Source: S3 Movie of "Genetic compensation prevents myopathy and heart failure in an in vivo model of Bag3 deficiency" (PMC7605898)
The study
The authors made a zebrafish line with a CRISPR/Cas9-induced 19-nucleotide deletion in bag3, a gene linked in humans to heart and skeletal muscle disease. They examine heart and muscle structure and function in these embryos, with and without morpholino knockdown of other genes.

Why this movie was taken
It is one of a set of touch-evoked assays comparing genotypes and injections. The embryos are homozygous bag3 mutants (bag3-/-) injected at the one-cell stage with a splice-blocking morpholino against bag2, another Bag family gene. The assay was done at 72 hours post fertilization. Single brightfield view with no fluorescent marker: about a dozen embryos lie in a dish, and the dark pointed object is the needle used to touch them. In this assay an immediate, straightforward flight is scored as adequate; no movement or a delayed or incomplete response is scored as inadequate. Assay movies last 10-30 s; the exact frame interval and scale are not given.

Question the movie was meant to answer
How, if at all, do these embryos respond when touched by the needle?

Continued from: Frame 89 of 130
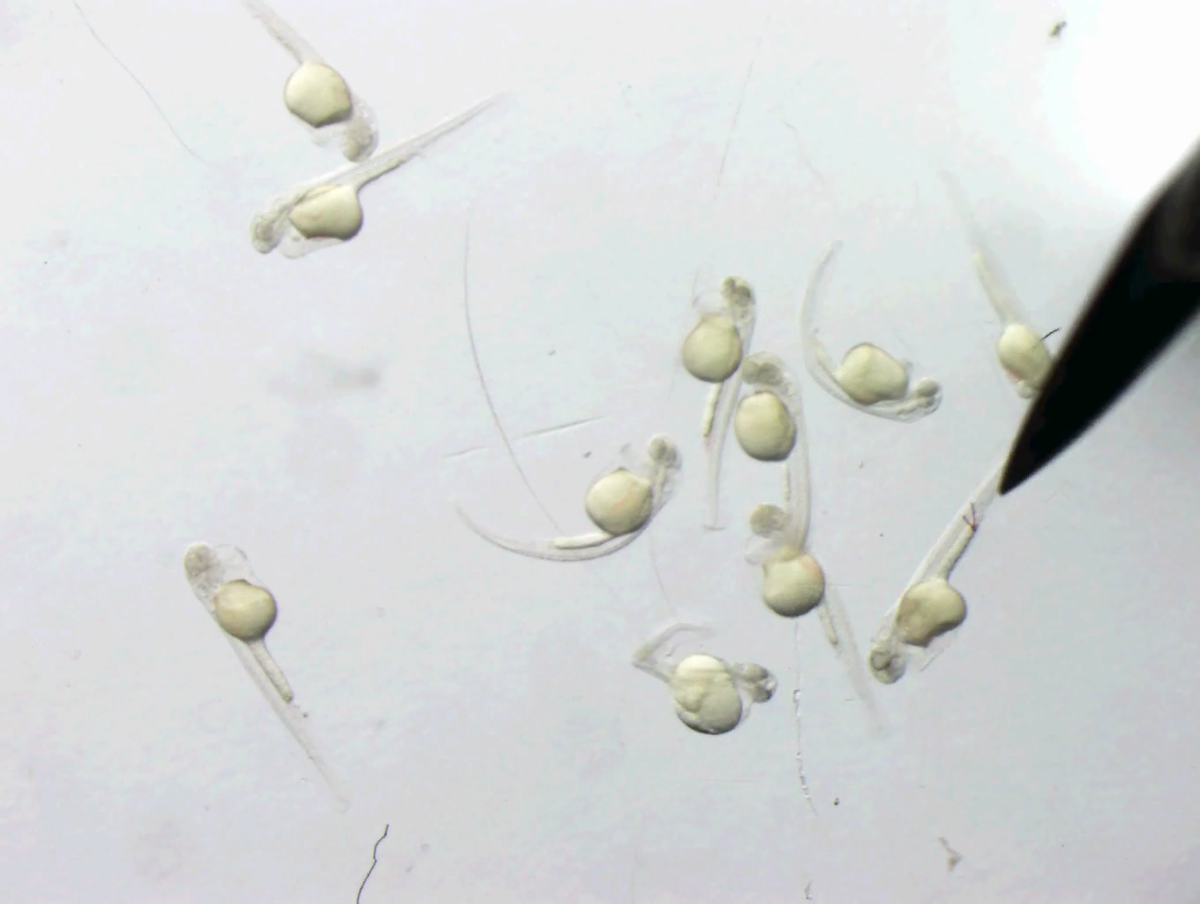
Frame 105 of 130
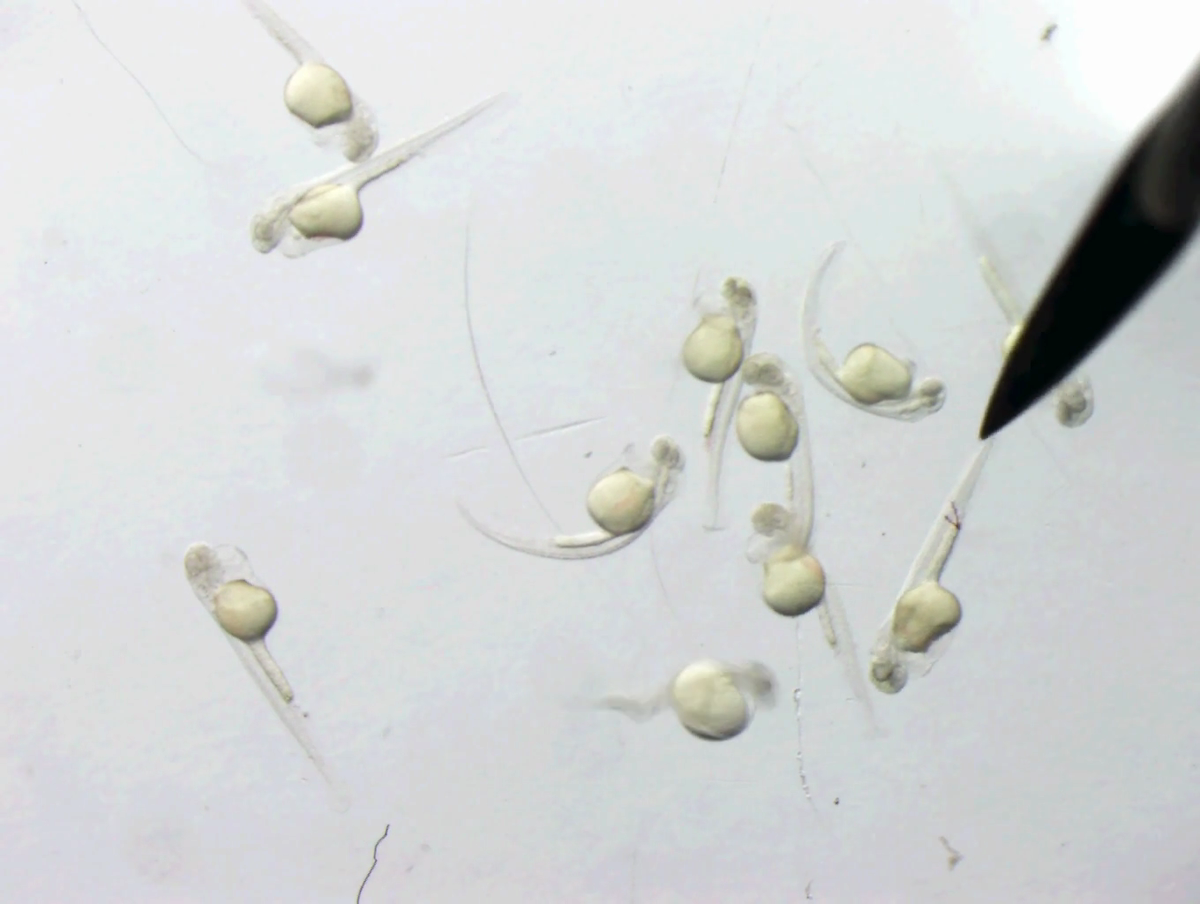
The reddish-patch embryo makes no second escape, although the needle now strokes its distal tail repeatedly. The tip works back and forth near the tail end, where it should excite Rohon-Beard neurons if it touches skin. The trunk stays straight, and the tail only tilts slightly the way the tip moves, as passive pushing would do. If the movie fits the stated 10-30 s, this stillness lasts at least about a second, far longer than a healthy larva needs to flee, so the immediate response has probably failed. This animal moved when touched earlier, so habituation, fatigue or a raised threshold are likelier than lost sensation.

The neighbour under the shaft also does not bend; its head simply comes into view as the needle shifts.

The kinked-tail embryo contracts at least twice, far from the needle. At the start its head smears and its tail is flung out almost straight for one frame (90). It jumps a little further round (95), lies still for about ten frames, then smears again at the end as the tail swings outward around a nearly stationary yolk. Its motor neurons can evidently still drive fast twitches, probably spontaneous.

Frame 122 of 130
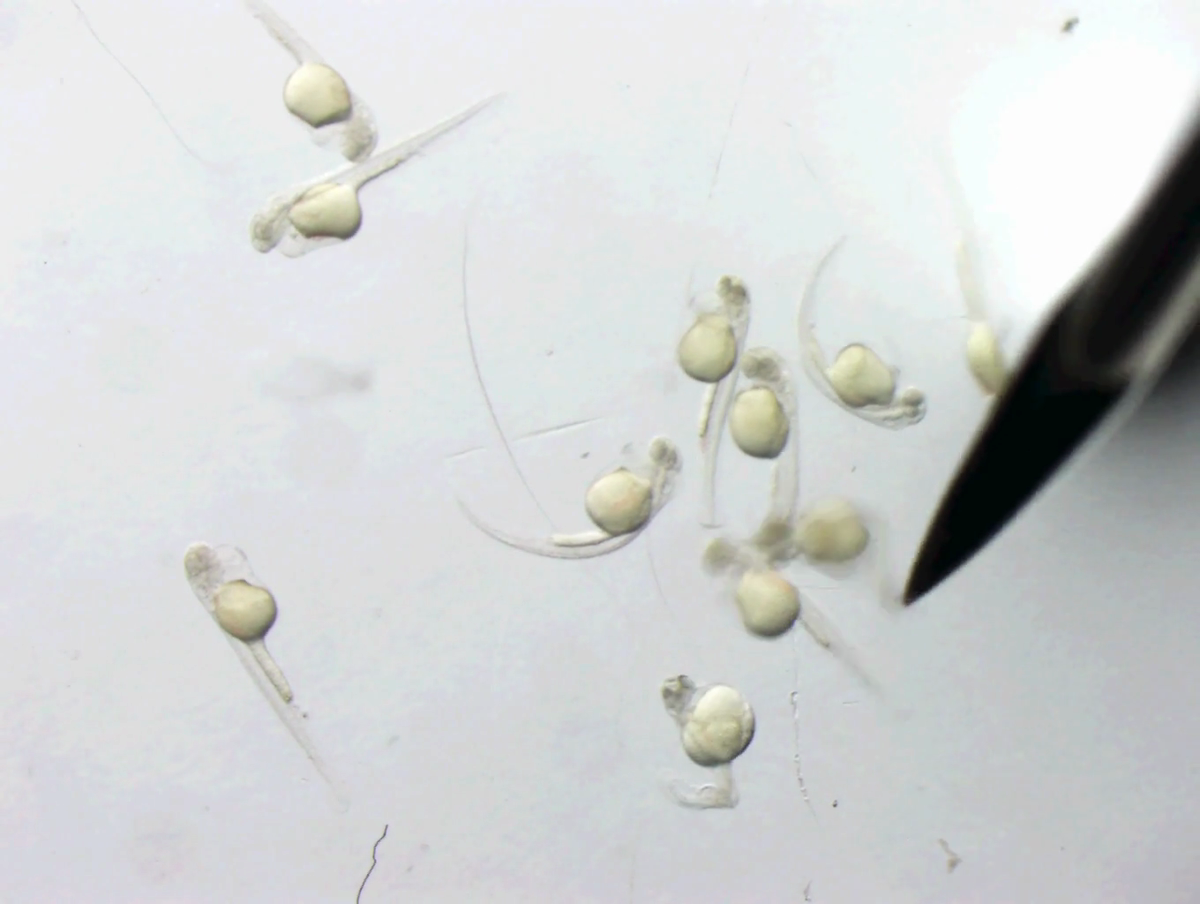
The reddish-patch embryo makes a second active escape, again late. Through frame 119 it stays straight under repeated strokes, with only a small tilt as the tip moves. As the tip works along its tail, the trunk begins to blur (120), then the whole body curls into a tight ring around the yolk (121) and uncoils a frame later with the head thrown to the far side. The yolk travels nearly two yolk diameters. The tip is advancing in these frames, but the yolk moves toward it and past it, so contraction rather than pushing drives the movement. Touch still reaches working muscle in this animal, and repeated or stronger touch may be needed to bring the circuit to threshold. The delay would score as inadequate, and sustained swimming isn't shown. The nearest clustered neighbour is displaced where it arrives, probably by the collision.

The kinked-tail embryo finishes its last twitch with a large swing round the yolk (107), the tail folding again. After a pause it jumps once more (115), and its head and tail smear in another brief twitch (119), still without propulsion.

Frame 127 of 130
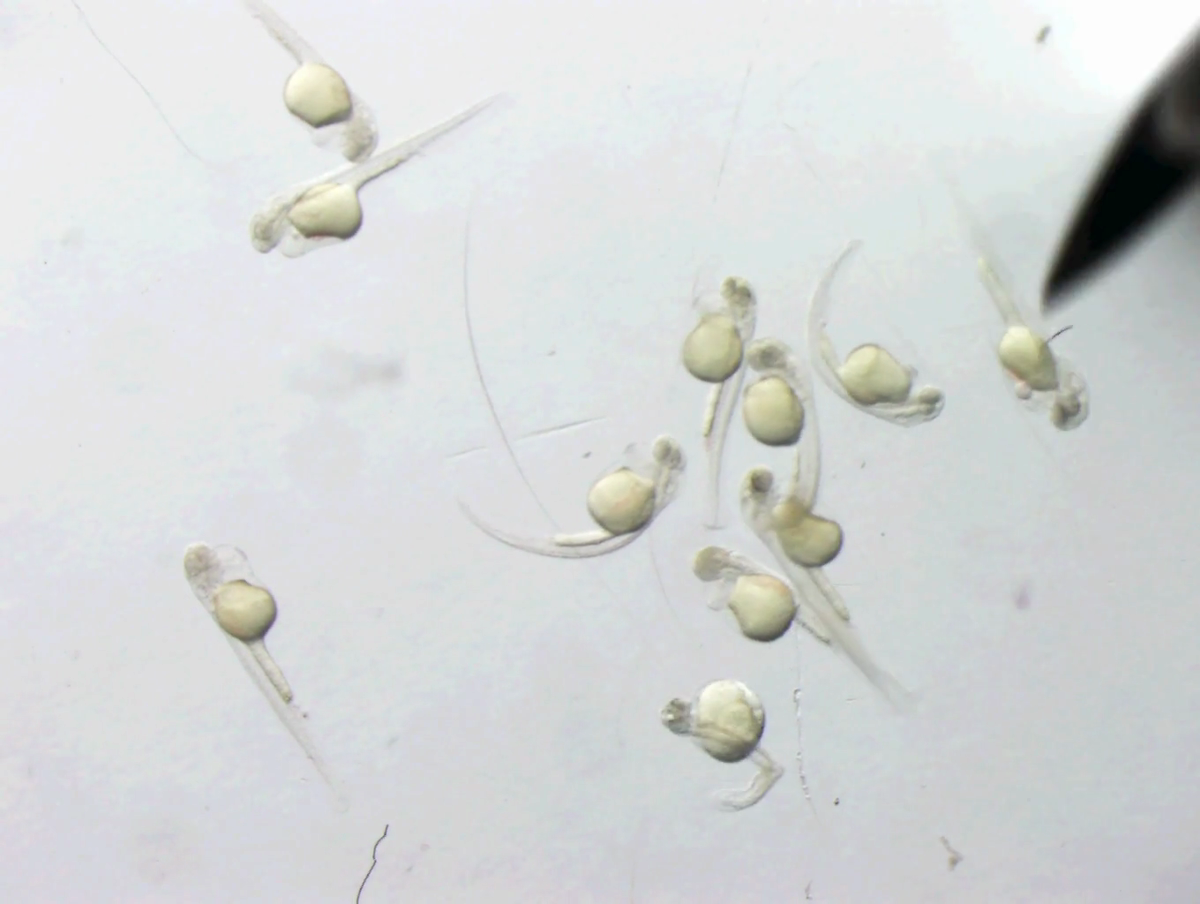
The late escape of the embryo stroked at its tail ends almost as soon as it begins. One frame after its motion blur, the head and yolk are sharp again, with the body lying straight among its neighbours. It then holds that position as the needle withdraws, with no visible tail beats. Motor neurons therefore probably drove only a short burst. Weak fibres, a spinal rhythm that dies out, or simple obstruction by the crowded neighbours could each explain the stop.

The kinked-tail embryo twitches once more, well away from the needle. It holds still, its head and tail smear for one frame, and it settles with the trunk rolled across a nearly stationary yolk and the tail swung to the other side. Brief contractions persist to the end without propulsion.

The embryo beneath the shaft stays straight when uncovered, with no flight on release. A small reddish bulge in the clear space at the front of its yolk may be the heart or pooled blood, compatible with poor circulation.

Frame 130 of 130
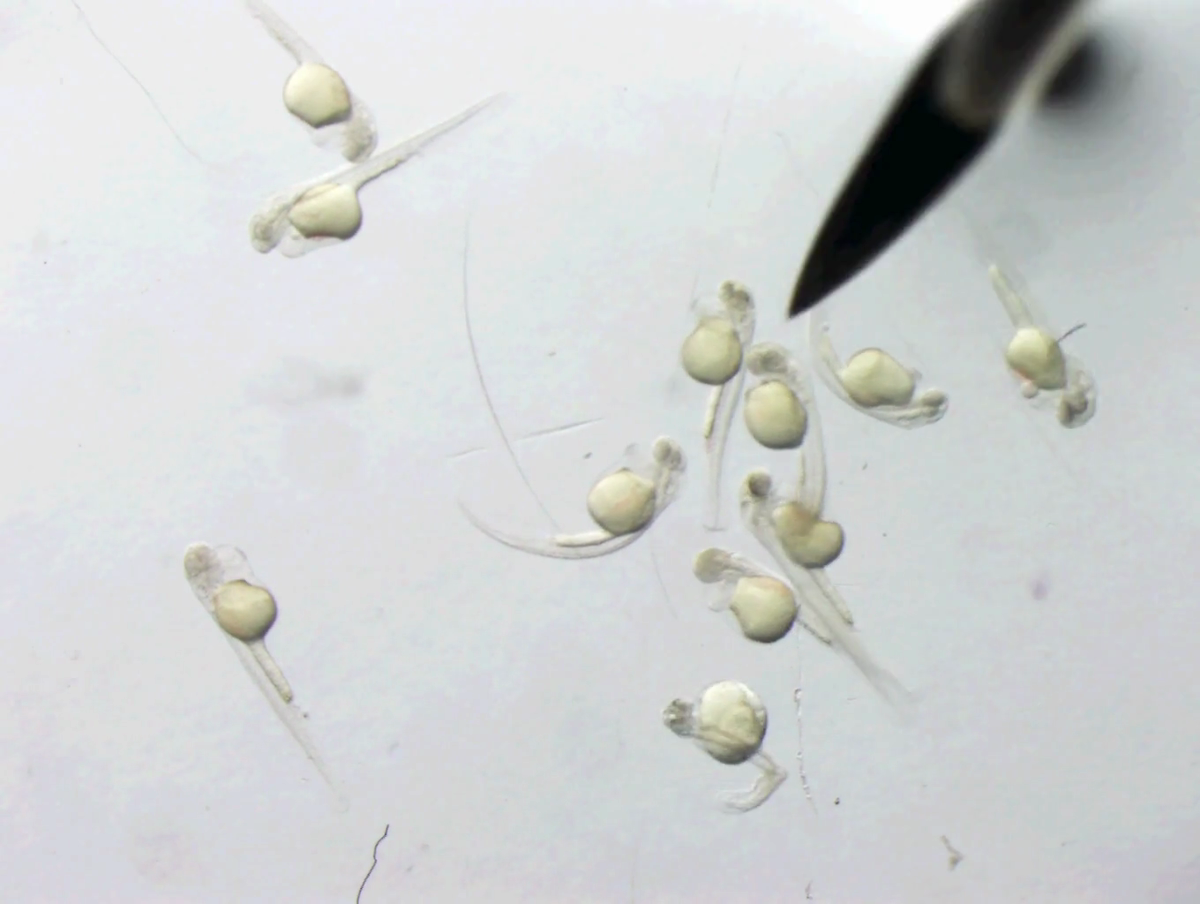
No embryo moves actively in these last frames. The embryo uncovered by the needle makes no delayed flight, and the kinked-tail embryo keeps its folded posture between twitches. The needle reaches the distal tail of a strongly curved embryo only at the end, partly hiding it. Its trunk keeps the same bend and its slight shift fits refraction or a nudge, but the movie stops too soon to score this test.

Across the movie, no touched embryo gives an immediate, straight flight. Yet all three with convincing contact bend at least once: the first curls briefly near the start, the second makes one shallow bend, and the reddish-patch embryo moves late on two occasions and stops quickly each time. Those movements, with the kinked-tail embryo's repeated twitches, argue against complete paralysis in these animals. What is missing is the sustained swim. Weak fibres left without enough Bag-dependent protein maintenance would fit, but poor circulation, slow development, a faulty spinal rhythm or morpholino toxicity would too. Separating these needs the matched controls and direct views of muscle.

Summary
Touch on a zebrafish embryo's skin normally excites Rohon-Beard or trigeminal neurons, which drive hindbrain and spinal circuits, motor neurons and finally trunk muscle. By 72 hours this produces a fast bend and swim. Times here are frame numbers, because the interval is unknown.

The first touched embryo curled briefly at frame 5 while the needle was still, then only followed the needle's pushes until release (33). Brief head approaches to its neighbours produced no escape (33-35), though contact was unclear. A tail-touched embryo made one shallow bend (39), then none during further stroking (to 65).

The reddish-patch embryo stayed straight under repeated tail touch (66-82), then bent, turned and moved about half a body length (83-84). Stroked again from 89, the same animal coiled tightly and moved once more (120-122), then stopped. The kinked-tail embryo twitched throughout, each time turning the same way round its yolk. Muscle can therefore contract, but sustained propulsion was never seen.

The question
These embryos respond poorly: none gives the immediate, straightforward flight scored as adequate. All three with convincing contact bend at least once, but two go nowhere and one moves only after repeated touch and then stops. The final test is cut off at frame 130.

The failure is clearest after the first bend. In the companion movie of bag3+/+ and +/- embryos given the bag2 morpholino, touched embryos also lie still for a few frames, but then beat their tails repeatedly; one covers more than two body lengths. Mutants given a bag3 morpholino flee too. Bag2 knockdown in the siblings, or mutation with another morpholino, is thus not enough; the defect seems to need bag3 loss together with bag2 knockdown. Probably Bag2 partly covers for Bag3. In zebrafish appb mutants, decay of the mutant mRNA raises related genes (PMC11164851), but this movie does not test that. Nor does it show whether circuit, muscle or general illness is at fault.

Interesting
1. The kinked-tail embryo twitches repeatedly, mostly far from the needle (clearest at 12, 17, 28, 43, 65, 74, 90, 105, 119, 125), and turns well over one full circle, always the same way. This could be spontaneous firing, resembling the pacemaker-driven coiling of younger embryos (PMC4179717), with the bent tail steering each push. I am sure of the contractions, less sure of their cause. Film undisturbed embryos at high speed and record motor nerves.

2. One embryo twice moved late after repeated tail touch (83 and 121). Its pathway works but may need summed input, and its bends do not become swimming. Both movements are convincing. Apply calibrated touches, image Rohon-Beard and motor neuron calcium, and measure force during direct muscle stimulation to separate threshold, rhythm and strength.

3. Several embryos have swollen clear spaces and large yolks, and some have reddish patches. The study's heart movie of the same combination is captioned as showing reduced contractility, so poor circulation could weaken movement indirectly. Pale bodies also occur in the matched controls, so pallor is no sign of illness. I am confident of the swelling, unsure of blood pooling. Measure blood flow, stain haemoglobin, and attempt bag2 mRNA rescue.

